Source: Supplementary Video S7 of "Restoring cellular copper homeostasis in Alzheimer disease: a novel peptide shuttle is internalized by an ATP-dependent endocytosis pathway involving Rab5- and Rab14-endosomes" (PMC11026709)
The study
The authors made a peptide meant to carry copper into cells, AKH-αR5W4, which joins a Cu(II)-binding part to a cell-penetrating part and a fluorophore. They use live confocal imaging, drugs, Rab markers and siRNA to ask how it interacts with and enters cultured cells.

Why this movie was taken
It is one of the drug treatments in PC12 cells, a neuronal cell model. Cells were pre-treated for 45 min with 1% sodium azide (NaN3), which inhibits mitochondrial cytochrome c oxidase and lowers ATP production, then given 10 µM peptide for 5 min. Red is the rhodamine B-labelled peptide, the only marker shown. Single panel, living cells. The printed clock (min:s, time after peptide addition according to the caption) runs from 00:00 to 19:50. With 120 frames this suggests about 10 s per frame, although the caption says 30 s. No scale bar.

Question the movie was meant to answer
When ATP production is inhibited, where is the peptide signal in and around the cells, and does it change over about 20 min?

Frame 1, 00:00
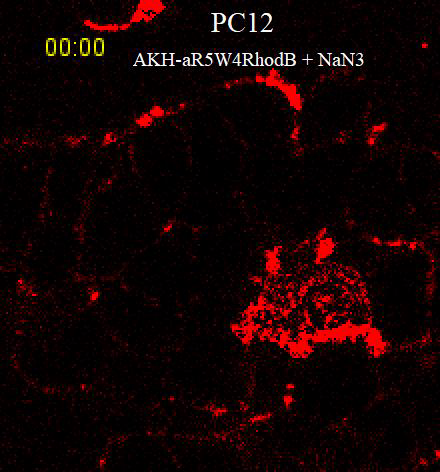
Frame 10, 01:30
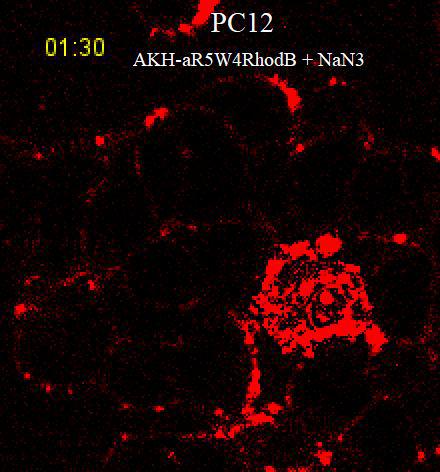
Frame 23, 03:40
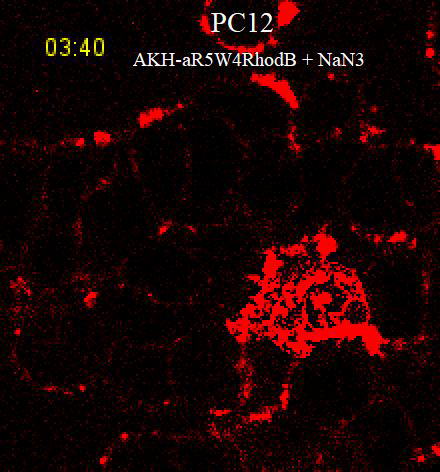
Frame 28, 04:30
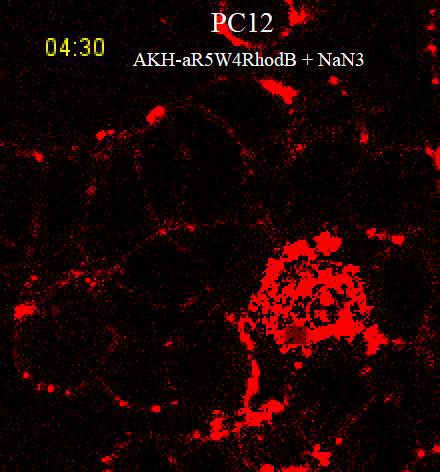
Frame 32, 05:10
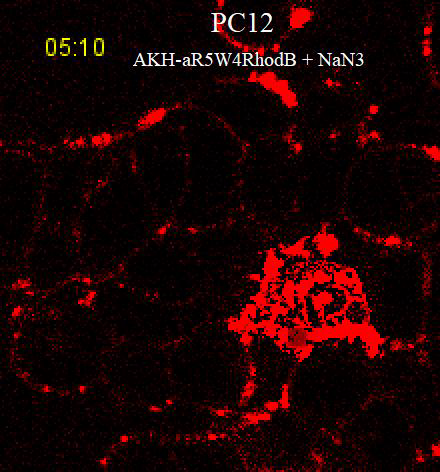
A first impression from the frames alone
Surface peptide keeps building up for 20 min under azide, with little visible entry. Seen: at closely matching focal levels (00:00 and 19:50; 01:00, 06:00, 13:00 and 17:50), most rims and contacts become stronger, about 1.5 to 4 times by the end according to the notes, while interiors stay mostly dark. The gain is uneven: some borders become nearly continuous while others stay beaded. Known: arginine- and tryptophan-rich peptides can bind anionic lipids and surface sugars without ATP, whereas endocytosis needs ATP. Inference: binding and internalisation are uncoupled, and if removal by endocytosis is impaired the coat may partly grow because of that. The slow rise also suggests that binding sites were not filled early. Residual glycolytic ATP, saturation and imperfect focus matching limit the claim.

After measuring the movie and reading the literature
Peptide coats cells with or without azide
In one field of azide-treated cells a red peptide keeps collecting on the cell outlines for 20 minutes while few internal spots form, but outlines brighten about as much in one untreated field, so the coating gives no sign of being caused by blocked uptake.

Three decisive tests are missing: no surface quench or wash, no ATP measurement, and no second azide field. That rim signal is surface-bound peptide, and why it grows, are therefore inferences.

What is seen is clear. In one field of azide-treated PC12 cells the outlines brighten for 20 minutes: 41 of 41 image tiles rose, with a median background-corrected gain of 87, as did 12 of 12 hand-drawn borders. The medium barely changed. Single borders jump with focus and clipping grows, so fold values are rough. Entry is low but not absent: 3 of 12 azide discs averaged at least half a spot at the end, against 6 of 11 untreated discs. Every azide disc also gained a little diffuse signal.

The first reader suggested that blocked endocytosis might thicken the coat. The untreated movie gives no support. There 26 of 27 tiles rose, by 81, not distinguishable from azide (p = 0.63), although vesicles were forming. These are two fields with non-independent tiles, so a moderate effect could hide. One result points the other way: bafilomycin, which also lowers entry, gave a larger fold rise than azide (5.55 against 3.61), perhaps because its rims began dimmer. GPN did not differ.

The simplest account is continued adsorption of a positively charged peptide, with azide acting on the later vesicle step. Supply is uncertain. Captions of the drug and untreated movies count time after peptide addition, those of the Rab movies after washing, and Methods describes washing. Rims in the Rab14 movie rose less (1.75-fold, 18 of 20 tiles), which fits, but that movie is heavily clipped.

The movie itself needs care. The overfilled cell turns black, yet the paper's figure of the same field shows it solid white. Background subtraction of a saturated area would do this; the hole is probably processing.

The source paper already shows the result. Figure S3A has this field at 0, 10 and 20 minutes with strengthening rims in all conditions, and S3B gives flat azide spot counts. The text reports heparin-sensitive binding and acid-resistant membrane staining. What remains new is only the rim measurement. Elsewhere, binding without entry is established for penetratin: similar cell-associated peptide at 37 and 4 °C, about ninefold less inside, and surface accumulation does not predict uptake.

Verdict: observation confirmed in one field; binding with reduced vesicle entry is supported and ordinary; coat growth from blocked removal is unsupported but not excluded.

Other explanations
1. Blocked endocytic removal thickens the coat: about 10% as a major cause. For: few spots; the larger BafA1 ratio. Against: azide gain not above untreated (87 vs 81). Needs replicated fields and a surface quench; cannot be run here. 2. Focus or settling: about 8% as main cause, certain contributor of scatter. For: single-frame jumps. Against: 41 of 41 tiles and 12 of 12 segments rise, in every other movie too. No z-stack, so not excluded. 3. Gain or display change: about 2%. Medium rises only a little under azide, and is flat untreated in a check (8.2 to 8.3; drift-tolerant measure 11.4 to 13.4). 4. Redistribution from preloaded patches or overfilled cells: about 5% as main cause; untestable here. 5. Processing makes interiors look empty: the black hole in the overfilled cell is solid white in the figure; rolling-ball simulation makes such a hole in a saturated cell but removes only part of a dim noisy fill (48 to 38-42). So it explains the hole, which is inferred, not the low spot count.

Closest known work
Nearest: PMC11026709 Fig. S3 (source, opened): same field, same result in pictures; new here is only the rim measurement and its comparison with untreated cells. PMC5107916 (passages opened): penetratin total cell-associated peptide similar at 37 and 4 °C, internal falls 22 to 2.4 µM in wild-type cells, surface pool 10-100 times internal; same uncoupling, by cold rather than azide, no time-lapse. PMC3167814 (passages opened): surface accumulation of penetratin does not predict internalisation; biochemical, other cells. PMC7663799 (passages opened): NT4 binds surface heparan sulfate then enters; dynasore stops internalisation; no azide. PMC6343925 (RW9 in vesicles): not opened, search opening only.

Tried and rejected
Fixed mask without drift tolerance gave the same direction (33 to 81). Short fixed segments in the Rab14 movie slid off moving borders, with no consistent rise, replaced by tiles. Rolling-ball erasure as the reason for dark interiors: not supported for a noisy dim fill. Saying azide makes the coat grow more than untreated: rejected. Saying all drugs behave alike: rejected, BafA1 ratio is higher. Spots were not counted in GPN, BafA1 or Rab14 movies. Literature searches match titles and abstracts only and found no closer azide rim time course.

